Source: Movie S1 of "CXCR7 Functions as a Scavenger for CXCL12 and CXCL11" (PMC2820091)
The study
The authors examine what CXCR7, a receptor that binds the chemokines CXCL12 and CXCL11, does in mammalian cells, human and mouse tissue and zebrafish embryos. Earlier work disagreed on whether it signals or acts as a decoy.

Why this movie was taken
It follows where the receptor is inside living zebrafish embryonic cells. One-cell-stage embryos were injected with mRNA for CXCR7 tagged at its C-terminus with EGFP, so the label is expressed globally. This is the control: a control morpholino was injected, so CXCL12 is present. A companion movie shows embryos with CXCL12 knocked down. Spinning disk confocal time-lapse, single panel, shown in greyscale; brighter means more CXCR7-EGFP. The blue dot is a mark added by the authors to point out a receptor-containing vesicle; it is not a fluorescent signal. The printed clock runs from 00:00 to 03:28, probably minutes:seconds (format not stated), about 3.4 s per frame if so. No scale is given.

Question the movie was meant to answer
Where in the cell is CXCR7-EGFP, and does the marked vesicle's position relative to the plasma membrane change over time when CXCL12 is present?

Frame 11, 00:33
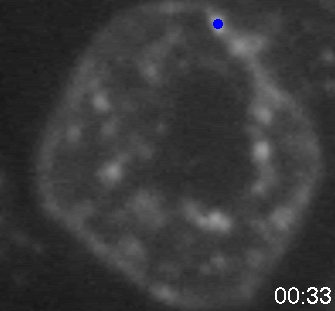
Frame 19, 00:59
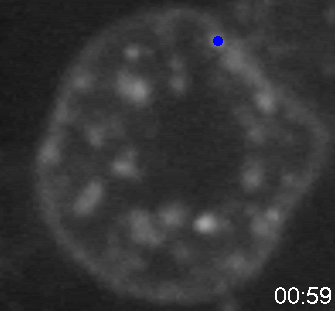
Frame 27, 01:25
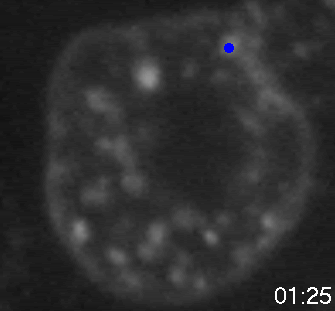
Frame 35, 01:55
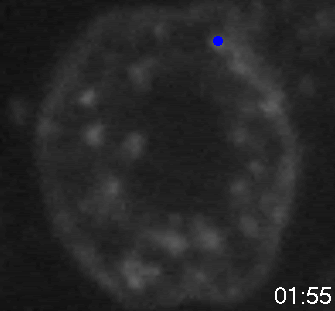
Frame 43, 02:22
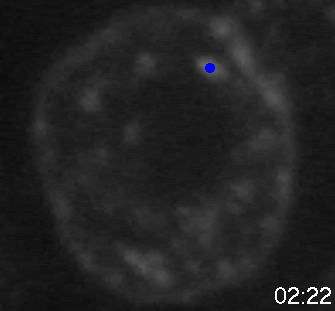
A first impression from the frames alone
One membrane corner hosts the marked vesicle, then a second CXCR7 spot, then the contact on return. Frames: from about 00:33 to 01:58 the marked vesicle sits at or near the end of the receptor-rich stretch. A second CXCR7 spot is distinct at the same corner by 02:15 and bright at 02:48, and the marked vesicle regains contact there around 03:05-03:08. Established knowledge: endocytosis and recycling can be concentrated at particular membrane domains, such as the edges of contacts. Inference: the edge of a cell-cell contact may be a fixed CXCR7 trafficking site, so place could matter as much as ligand. One cell and an author-placed mark make this suggestive only.

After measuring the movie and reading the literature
Lasting CXCR7 signal where two cells may touch
In one zebrafish embryo cell, a bright patch of the receptor CXCR7 is seen again and again at the corner where the cell's brighter edge begins, but the film does not show that vesicles leave from and return to that corner, because the authors' mark makes one long jump from an almost empty place to another spot.

First, what could not be tested or went against the idea. A fixed trafficking site needs departures and arrivals mapped around the rim, a membrane marker and 3D; the film has one plane, one label and one marked vesicle. A crude map of unmarked spots found 15 moves between rim and interior, none at the corner; it misses fast moves, so its power is low. The knockdown film has no recognisable contact corner.

What is seen, in one cell: part of the edge is brighter and straighter, about 1.8-2.0 times the frame mean against 1.2-1.3 on the free upper-left rim, with more light outside. This suggests contact with a labelled neighbour, an inference. The mark follows the upper end of this stretch from frame 1 to 35. In frames 37-56 a spot is detected in the corner area in 20 of 20 frames, but so are spots at two other windows along the stretch. Counting only strong spots, the corner does stand out: 17 of 20, against 9 of 20 at best farther along the stretch (310-340 deg). Earlier, a different rim site held 15 of 20. The corner is thus one of several lasting bright places, and its spot may be more than one object, since it steps by 11-16 px at times.

The sequence 'one vesicle leaves, a second appears, the first returns' depends on the mark staying on one object. At frame 36 it rests on the weakest signal of all 63 frames. One frame later it is 22 px away, five times the usual step, on a newly visible bright spot, while a corner spot lies 11 px from the old mark. The 'second' spot may be the original. A real fast move is also possible: it would equally leave no precursor, and frame 36 secures neither link.

The return is weaker than described. At frames 54-57 the mark is still 23-35 px from the fitted rim; a faint bridge to the corner spot grows. The last frames blur.

The paper reports pinching off and re-association, and Figure 5 shows this cell at 30 s spacing, which hides the jump; it names no preferred site. Repeated use of membrane sites is known for clathrin pits, and vesicle delivery at multicellular junctions for CCL21.

I conclude that a strong, lasting CXCR7 spot lies at a probable contact edge in this cell. That it is a trafficking site is unsupported (about 5%). The useful point is a caution: the single marked cycling event joins two objects with about even odds.

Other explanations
1. True departure from the corner and later return (the authors' reading, plus a second spot at the same site). For: vacated mark at 36, new spot at 37, bridge at 55-57. Against: no intermediate frame, no clear return to the rim (23-35 px away), 0 of 15 linked unmarked rim moves at the corner (links longer than 12 px are missed, so this test could not have found the marked jump and has low power). About 25%.
2. Fold, overlap or edge-on end of the contact giving a stable bright point without traffic. For: brighter stretch and brighter light outside, equal occupancy along the stretch at the loose threshold, no neutral membrane marker. Against: the spot is often round and separate from the line (frames 46, 47, 51-53). About 35% as a contributor.
3. Crowding plus selective marking: about 1.2 detections within one jump length in the previous frame; another rim site (40 deg) is as persistent earlier (15 of 20). About 40% as a contributor.
4. Bleaching, display or repeated frames as sole cause: excluded. Focus change is likely late (blur, frames 57-63).
Rivals 2 and 3 can hold together with the best explanation, so the numbers do not add to 1.

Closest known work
Nearest opened: PMC2731173 (passages read): clathrin-coated pits can form one after another at the same site (hot spots), primarily on adherent surfaces of some cultured cells. Same idea of repeated use; differs in clathrin rather than receptor, and substrate rather than cell contact. PMC11294460 (passages read): vesicles deliver CCL21 by local exocytosis at lymphatic endothelial multicellular junctions; same idea of traffic at a vertex, different cargo and cells. PMC3311620 (passages read): CXCR7 internalises and recycles in HEK293 cells after agonist; membrane site not addressed in what was read. PMC2820091 (source, opened): same cell, cycling only. Not opened, search abstracts only: PMC7519114 (ACKR3 binds Cx43), PMC12799421 (constitutive ACKR3 trafficking). Left as new: only one cell's strong CXCR7 spot at a probable contact edge; not the trafficking. Eight of ten searches were used; none returned CXCR7 trafficking at contact edges.

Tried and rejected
Whole-cell threshold outline and its distance map merged the neighbour and treated the image border as cell; those rim distances were discarded. A polar ridge fit replaced it; it fails at frames 34 (bottom) and 63, and the linked moves at 78 deg in frames 31-33 may come from this. LoG peaks split some spots under the filled mark, so duplicates were merged for counts. Whole-cell shift as the cause of the jump was rejected: 21.9 px relative to the centroid. 'Present in every frame' as evidence for a special corner was rejected, because other windows on the stretch also reach 20 of 20. Absence of a precursor at the new mark position was dropped as a discriminating test, since a fast vesicle gives the same.

